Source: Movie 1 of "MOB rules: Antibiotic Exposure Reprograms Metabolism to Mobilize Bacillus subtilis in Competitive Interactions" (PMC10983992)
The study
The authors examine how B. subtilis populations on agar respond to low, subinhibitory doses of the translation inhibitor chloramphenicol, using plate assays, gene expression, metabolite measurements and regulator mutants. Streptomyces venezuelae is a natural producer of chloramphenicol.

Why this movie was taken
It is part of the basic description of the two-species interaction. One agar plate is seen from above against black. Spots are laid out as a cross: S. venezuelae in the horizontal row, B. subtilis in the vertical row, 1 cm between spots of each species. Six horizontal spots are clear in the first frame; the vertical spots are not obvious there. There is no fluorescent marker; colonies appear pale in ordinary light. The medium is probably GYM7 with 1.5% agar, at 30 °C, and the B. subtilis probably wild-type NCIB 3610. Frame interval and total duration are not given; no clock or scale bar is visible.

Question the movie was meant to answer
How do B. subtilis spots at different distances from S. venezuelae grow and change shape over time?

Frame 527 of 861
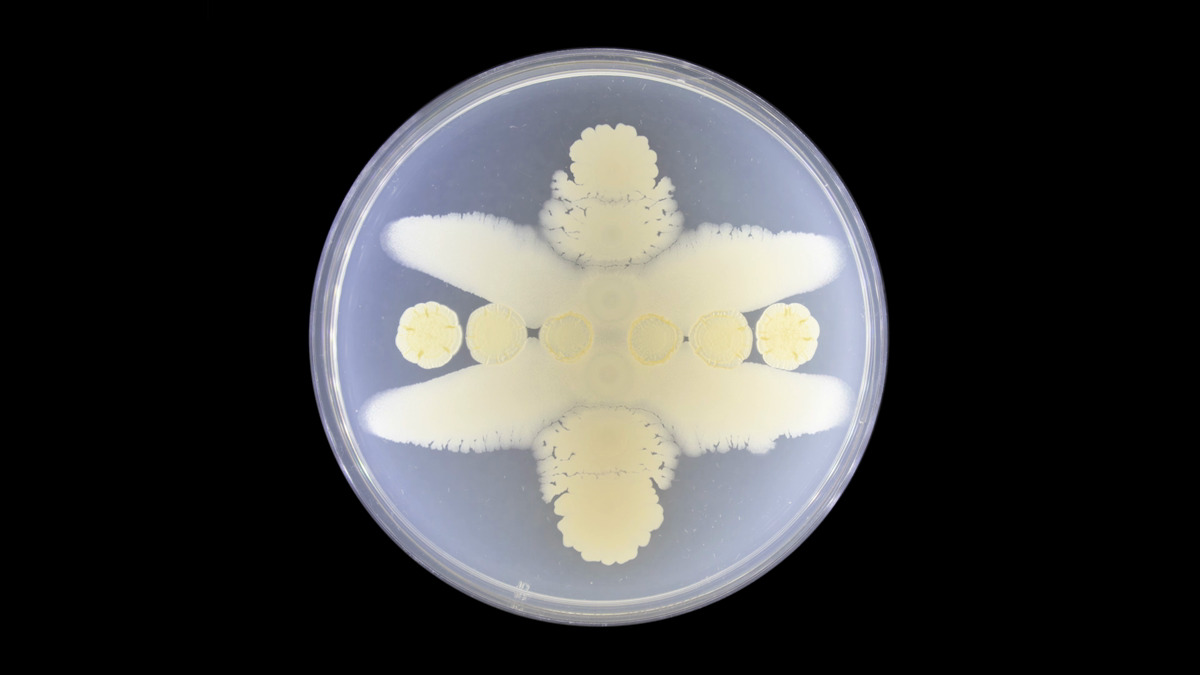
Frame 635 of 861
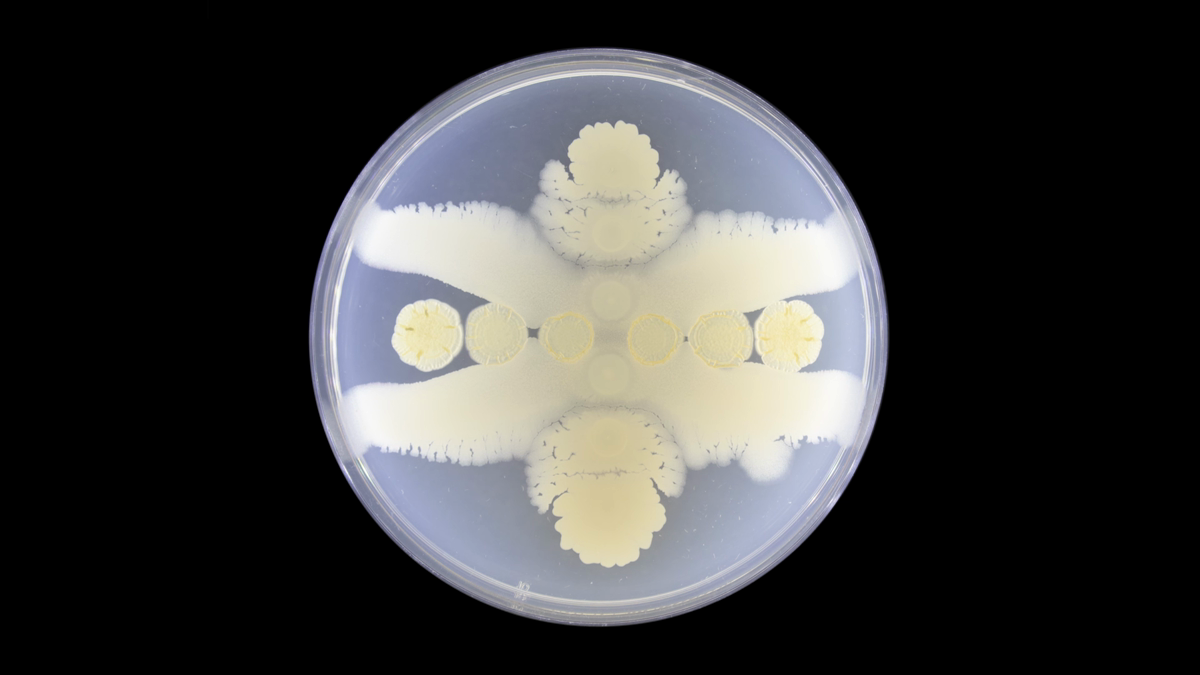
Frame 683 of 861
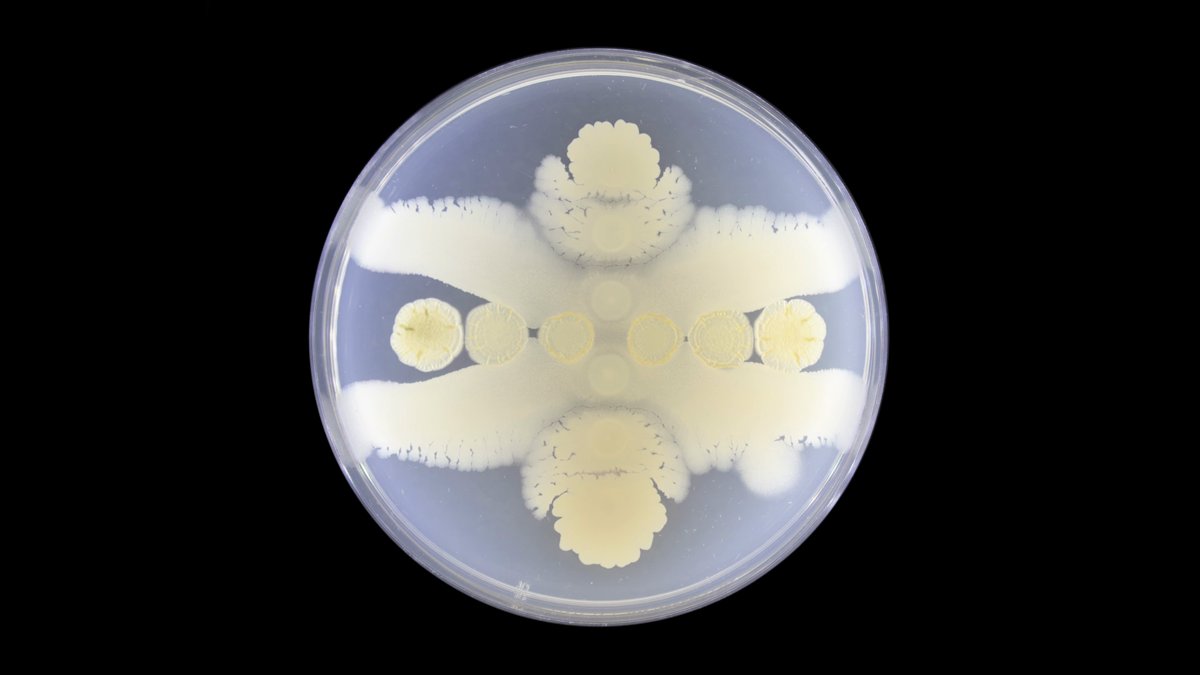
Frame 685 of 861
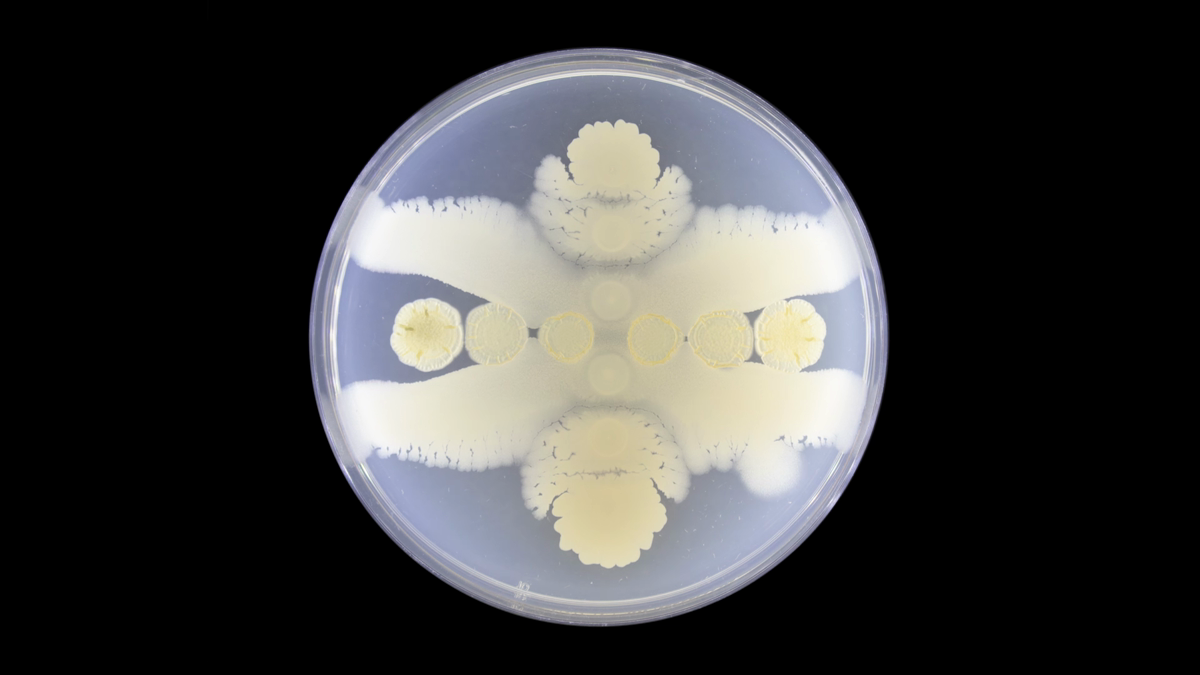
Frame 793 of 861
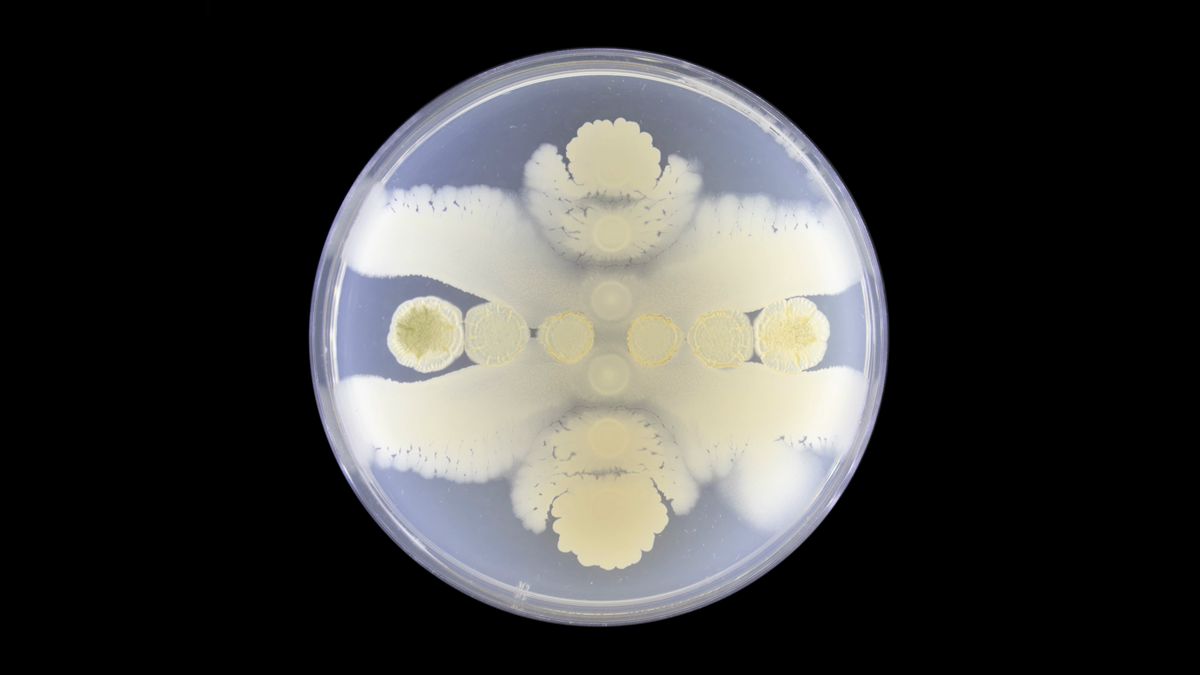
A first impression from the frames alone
A single flank sector breaks away as a smooth, fast, hazy fan. Seen: a small bump first rises around frames 492-527, then becomes a rounded, finger-free fan that outruns the clefted fringe beside it until it meets the dish wall. Neighbouring cells of the same flank keep making slow fingers. The fan keeps its own shape as it moves away from the producers. Known: new variants in expanding bacterial populations often appear as smooth sectors. Inference: a heritable matrix or motility variant, possibly selected under translation stress, or cells re-entering sliding on locally wetter agar. A single origin and lasting advantage favour a variant; the later hazy outgrowths elsewhere weaken that reading.

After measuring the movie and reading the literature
One stretch of colony edge keeps sliding outward
On one plate, one of four comparable edges of a drug-mobilised bacterial colony kept a smooth 3-mm stretch that advanced almost three times faster than the fingered edge beside it; whether this was a mutant, a persistent sliding state or wetter agar was not tested.

When Bacillus subtilis sits near Streptomyces venezuelae, low chloramphenicol makes the nearest colonies slide across the agar. Here the two inner colonies send smooth tongues sideways, parallel to the producer row. The tongues' four outer flanks slow and break into fingers separated by clefts. On one of the four, on the only such plate, one stretch behaves differently.

What would decide the cause was not done and cannot be done from the movie: re-spotting fan and finger cells without drug, sequencing them, and counting fans on replicate plates. So what follows is one event, described.

On the lower-right flank a stretch about 3 mm wide stays smooth while both sides notch by about frame 441-451, then grows into a rounded, finger-free fan. Its front moves at 0.24 rising to 0.29 px/frame. The adjoining flank moves at 0.10-0.11, the distal flank slows to 0.05, and the other three flanks settle near 0.11. Three thresholds agree. Before frame 501 its advantage is not separable from the variation among flanks. It is not faster than sliding itself: the last measured tip speeds were 0.30 and 0.42 px/frame. Nor is it hazier than its proximal neighbour until about frame 751. The safest description is that one stretch kept sliding, or resumed, where its neighbours did not.

Neither of two other movies shows a fan. A uniform chloramphenicol disc varies in speed by at most 1.34 times its median; drug-free fingers vary by up to 3.4 times but stay sharp. The reporter movie shows mild lobes, by eye. Neither repeats the two-species layout.

A heritable variant is the leading single reading at about 40%: one origin, a lasting advantage, and sideways spread over neighbouring fingers. The source paper shows that loss of codY or abrB is enough for expansion without drug. Against it, the fan's look and speed match ordinary sliding, its founding stretch is already wide, and a second rounded lobe and wall films appear elsewhere about 250 frames later. A persistent non-genetic sliding state (about 30%) and a local physical cause (about 25%) remain open; agar brightness before arrival showed nothing unusual, but a thin film could be missed.

The authors showed by transplantation that mobilisation in bulk is not due to mutants; their figure of this layout stops at 24 hours. Edge outgrowths of B. subtilis have been traced to swrA and comP mutations, and the same laboratory found sliding yfiJK mutants in another Streptomyces contest. If genetic, this is a new case of a known kind; only the time course on a mobilised flank is new.

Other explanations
1) Non-genetic: a stretch that never left, or re-entered, the sliding state, about 30%. For: it never visibly fingers, looks like the tips, moves at about the last right-tip speed (0.30); mobilisation is reversible. Against: it must persist some 300 frames beside non-sliding sister cells. Untested.
2) Local physical cause (wetter agar, or a bulge reaching fresh agar first), about 25%. For: film-like wall growth and rounded lobes later, haze rising on ordinary flanks too, fan centre drifting outward. Against: those come about 250 frames later; agar brightness at the site before arrival fell as elsewhere (red 178 to 174, against 166 to 160 and 182 to 179, frames 1 to 351), though a thin film could be missed; medians of the other three flanks never run away.
3) Contaminant or satellite colony, about 5%. Against: it emerges from the edge with no separate colony ahead. Identity untested.
4) Imaging artefact, below 1%: three thresholds agree, no duplicate frames or visible drift.

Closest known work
Nearest by visible event: PMC13228054 (passages opened). Outgrowths at B. subtilis macrocolony edges, restreaked and partly sequenced, carried swrA or comP mutations; attributed to selection at the edge. Same: edge outgrowth outpacing its parent colony. Differs: mainly spsM::kan natural isolates on LB, no antibiotic or competitor, reduced swarming rather than sliding, genetics done.
Nearest by setting: PMC4672918 (passages opened), same laboratory. Spontaneous yfiJ/yfiK mutants in Streptomyces sp. Mg1 competition resist linearmycins and spread by sliding. Differs: lytic agent, isolated mutants.
PMC10578586 (passages opened): faster-spreading evolved colonies with ricT, rny, lexA changes over weeks; no drug.
PMC5821984 (passages opened): S. venezuelae chloramphenicol induces sliding needing surfactin and epsH; passages returned mention no fan.
PMC13689557 (passages opened): transient resistance expression in mobilised colonies; passages returned mention no fan.
PMC9007996 (search abstract only): fuzzy spreader variants in B. thuringiensis.
LEFT AS NEW: only the time course of one such outgrowth on a chloramphenicol-mobilised flank, with its speed against fingers and tips; no cause.

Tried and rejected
Runs that failed for memory or empty contours were redone. Fixed-centre growth from a point: not supported, fitted centre moves outward, though fits after frame 621 are weak. Late moisture as sole cause: not favoured because wall films and the second lobe follow the fan by about 250 frames, but not excluded. Speed ratio alone as proof of a mutant: rejected, no-Cm fingers reach 3.4. 'Bump first rises at 492-527': corrected, smooth stretch distinguishable by about 441-451. 'Fast': true against its flank, not against sliding tips. 'Hazy': not distinctive against the proximal fringe until about frame 751. Corrected from my first draft: the last right-tip speed is 0.30, not about 0.4, px/frame.

